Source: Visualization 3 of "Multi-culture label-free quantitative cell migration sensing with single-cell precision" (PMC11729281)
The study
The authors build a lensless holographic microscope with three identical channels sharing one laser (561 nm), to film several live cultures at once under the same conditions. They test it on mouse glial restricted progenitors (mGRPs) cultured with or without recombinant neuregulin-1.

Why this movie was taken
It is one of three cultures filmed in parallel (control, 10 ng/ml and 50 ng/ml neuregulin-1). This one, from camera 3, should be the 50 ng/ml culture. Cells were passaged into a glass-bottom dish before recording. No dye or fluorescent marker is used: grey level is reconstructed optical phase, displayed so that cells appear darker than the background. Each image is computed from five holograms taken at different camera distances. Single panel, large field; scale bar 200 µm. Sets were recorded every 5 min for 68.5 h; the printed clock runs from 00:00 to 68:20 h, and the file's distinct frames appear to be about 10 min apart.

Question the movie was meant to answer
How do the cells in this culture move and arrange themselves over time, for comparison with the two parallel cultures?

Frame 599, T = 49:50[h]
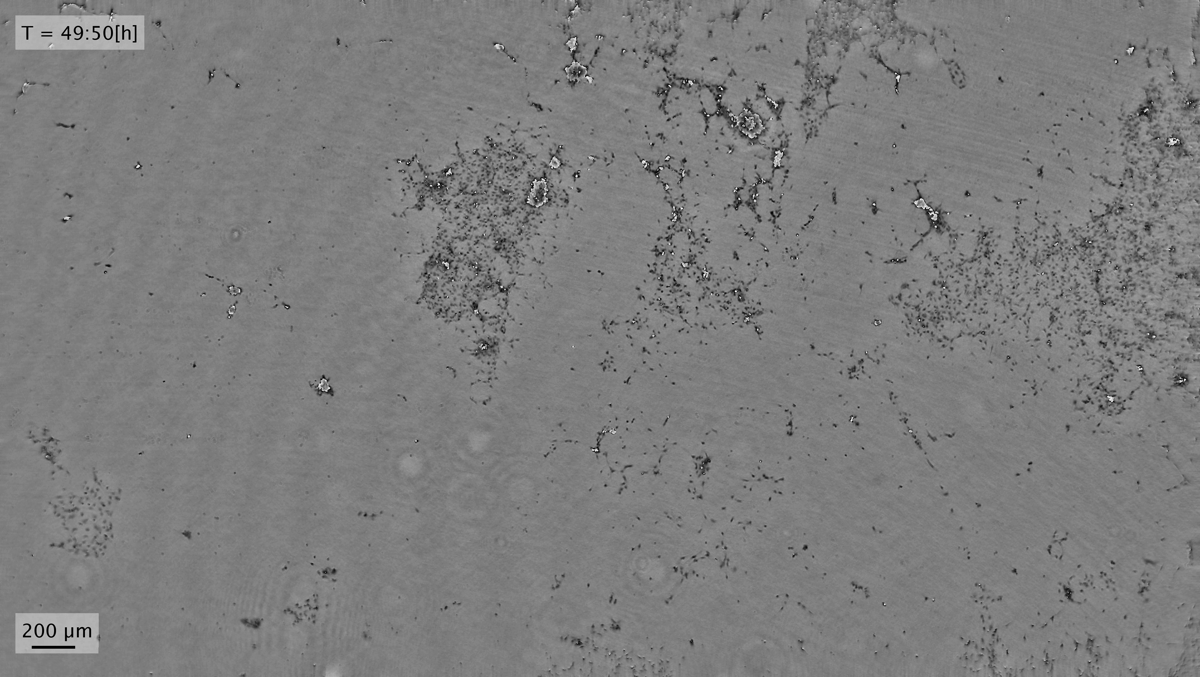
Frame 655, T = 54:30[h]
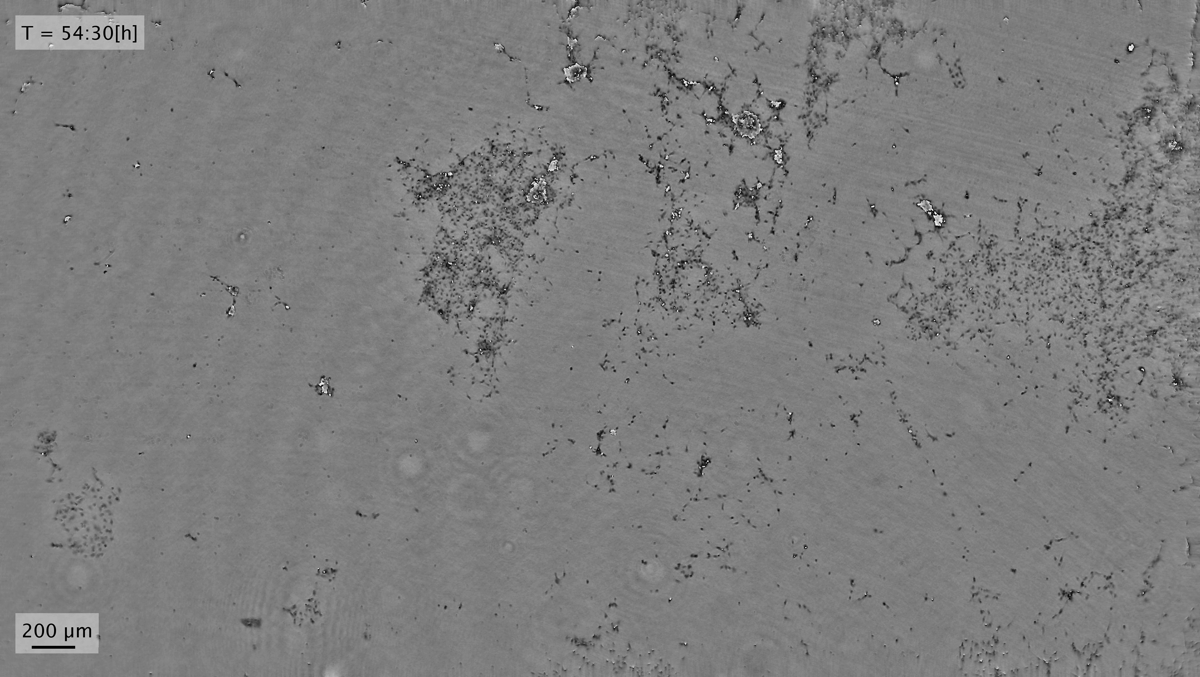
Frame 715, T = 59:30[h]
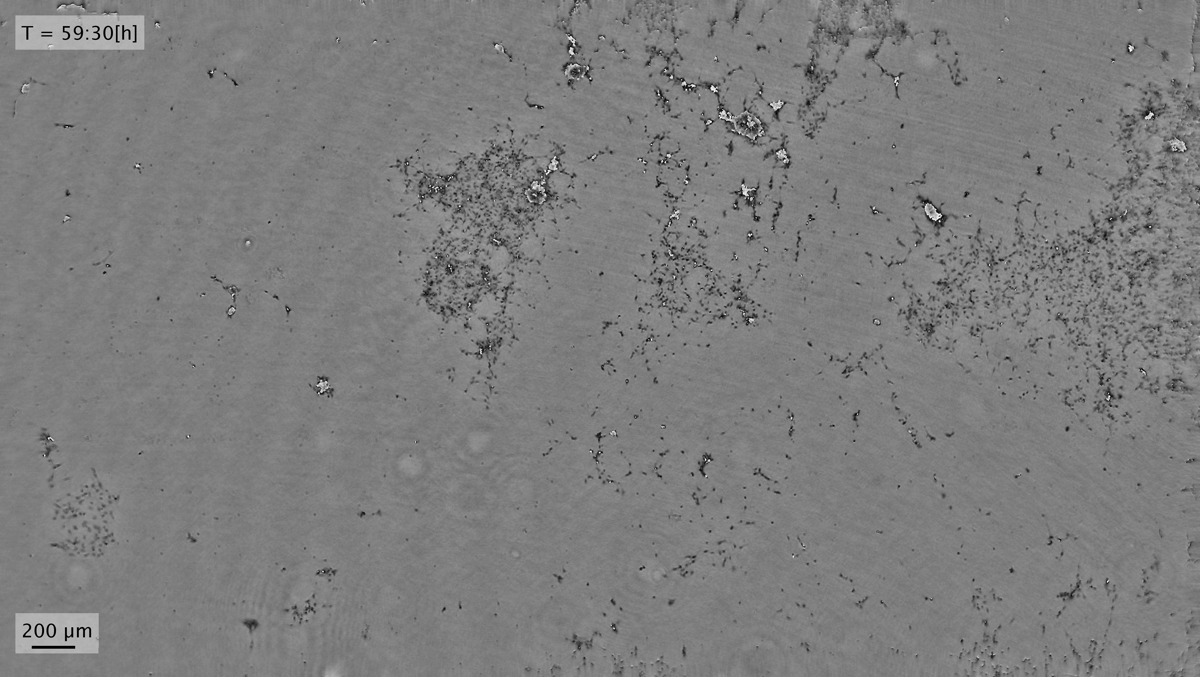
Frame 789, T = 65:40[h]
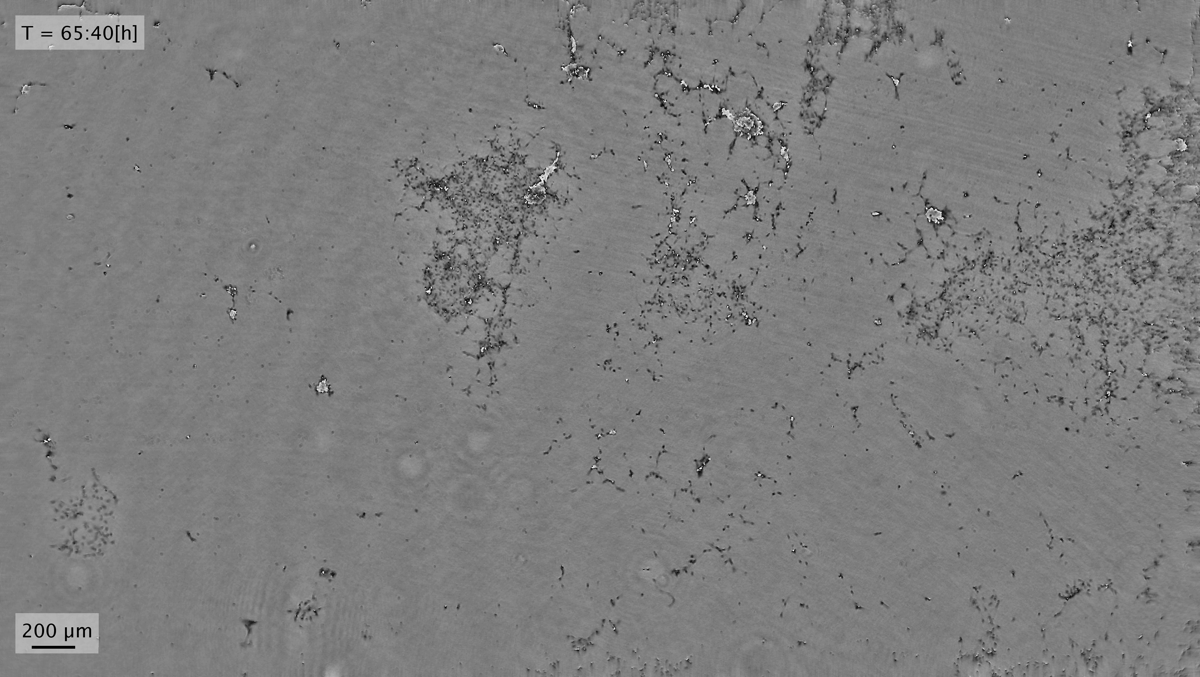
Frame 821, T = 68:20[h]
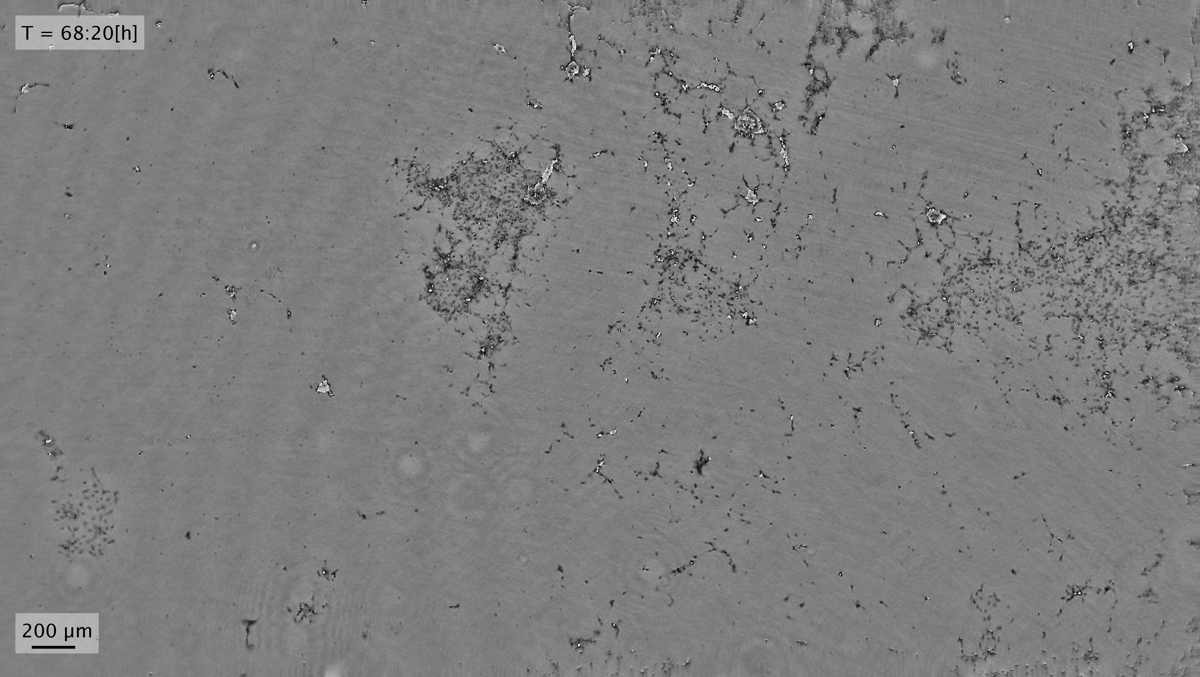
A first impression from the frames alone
The cell layer opens round holes late and the island begins to split into two lobes. The frames show a fairly even layer of separate cells for about two days. A small round cell-free gap then appears near the island's lower end from about 47 h. More gaps open by 54-60 h, and they enlarge or join. By 62-68 h an upper and a lower lobe are linked mainly by thinner cords of cells. The lower network shows an arch around a gap at about 53-59 h. Established knowledge: cohesive layers on a weakly gripped substrate can retract by nucleating holes (active dewetting) when contraction exceeds adhesion. Inference: these loosely packed progenitors may cross such a threshold late, through stronger cell-cell adhesion or loss of substrate grip. Local cell death could also open gaps. The outer outline mostly holds, so failure starts inside the layer as well as at its edge.

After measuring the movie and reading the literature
Late gaps often reopen near early gaps
Brain-derived progenitor cells first spread out and filled the gaps in their patches, then drew together into clumps and cords, and in two of three dishes the new gaps opened near early gaps more often than expected, though the cause is untested.

First, what goes against the claim. Cause is untested: there is no coating stain, death marker, force measurement or replicate dish. In the control dish late gaps do not match early gaps beyond chance when holes are counted (8 of 23, 5.8 expected). The island's own main hole narrowly misses the cut for an early gap.

The late gap in the island is real. In the lower right a rounded cell-free area opens between 45 and 49 h, settles at about 75-95 µm and stays to the end, without drift or defocus. Others follow along the right flank and neck, leaving cords. The cells appear to move, not die: the hole's optical phase falls by more than half, the ring outside gains, and the total stays flat from 40 to 50 h, falling about 5% by 55 h. This was tested for one hole. Cell tracks are weaker support: 4 of 10 cells were seen to end outside, not clearly more than before opening or in one control disk, and outward flow is small and missing at the start. A dense clump on the left moves away while the right rim holds, which suits gathering into clumps better than a film tearing.

Two parts of the first reading fail. The layer was not even at the start, since gaps of similar size were present at 0 h and filled. The change is not special to the island: gaps in dense areas shrink and then grow in 3 of 3 dishes, turning at 16, 27 and 31 h. Clear re-clustering beyond loss of cells is shown best in the 10 ng/ml dish, weakly here, and poorly in the control. Cell numbers also fall late, so loss may widen gaps.

The possible new point is where gaps form. Among late holes at places that cells occupied mid-movie, 15 of 25 here and 29 of 48 at 10 ng/ml lay within 20 µm of an early gap, against 8.3 and 19.9 at matched points. Pixel maps gave the same direction in all three dishes, but those pixels are not independent, and controlling for many time windows weakens the link to r 0.07-0.13. Slow persistence of density remains a serious rival to any memory in the surface.

The source paper shows stills and single-cell speed only. Clustering of neurons and cell footprints are known. Staining laminin beneath recurrent gaps, and reseeding cells on the same dish, would decide.

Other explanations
1) Active dewetting of a cohesive layer past a threshold (about 15%). For: rounded hole, phase conserved. Against: separate cells, one-sided opening, size stops near 90 µm, weak flow, early gaps. Traction and adhesion tests cannot be run here. 2) Cell death or detachment as main cause (about 12%). For: detections in dense areas fall 3453 (33 h) to 2851 (66 h) here, about 17%, and 29% from the peak in the 10 ng/ml dish; 2 of 10 tracks ended inside the hole. Against: phase balance during opening, for one hole only. No death marker. 3) Focus, drift or reconstruction artefact (about 3%); the low-contrast first frames are a weakness, but the map-level match holds with 4-8 h frames. 4) For the site match: ordinary slow persistence of density, not memory. It explains a large part: matched control points already give 8.3 of 25, 5.8 of 23 and 19.9 of 48, early-gap pixels are still emptier at mid-movie (1.75 v 1.34 px), and controlling for six-hour windows from 10 to 52 h cuts the correlation to 0.115, 0.134 and 0.073.

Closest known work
Nearest for the main behaviour: PMC3222678 (passages opened), evenly spread hippocampal neurons gather into clusters linked by tense neurite bundles on patterned surfaces; same even-to-clustered change, different cell, no early gap-filling phase and no return of gap sites in the passages read. Nearest for the site match: PMC8257581 (passages opened), MDCK, Caco2 and some RPE1 cells are guided by long-lived footprints they leave; same idea of substrate memory, single cells on patterns, no holes. PMC13469578 (passages opened): model of persistent holes in cohesive epithelial sheets, citing MDCK on soft gels; similar holes, but confluent sheets. PMC11052573 (passages opened): Schwann-cell adhesion versus repulsion sets dispersal or clusters; a possible mechanism, untested here. What is left as new: disperse-then-gap timing in glial progenitor patches, and late gaps near early gaps above matched expectation in 2 of 3 dishes. Ten searches showed no report of this.

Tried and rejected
A check returned no output and was redone (12). A check picked patches by density at 20-30 h, which biases the minimum; replaced by a check. A check failed on a missing library, redone as 38. Pixel-based shift tests (29, 38) gave stronger results than hole counts with matched controls (39); pixels within one hole are not independent, so the claim was narrowed to the counts and the control dish dropped. The island gap at (498,262) was dropped as a clean reopening because it was still fairly empty at mid-movie (5.0 px), and the main hole's nearby early-gap score, 4.7 px, is just under the 5 px cut, so the island by itself does not prove the site match. Not runnable here: coating stain, death marker, traction, blebbistatin, replicate dishes.

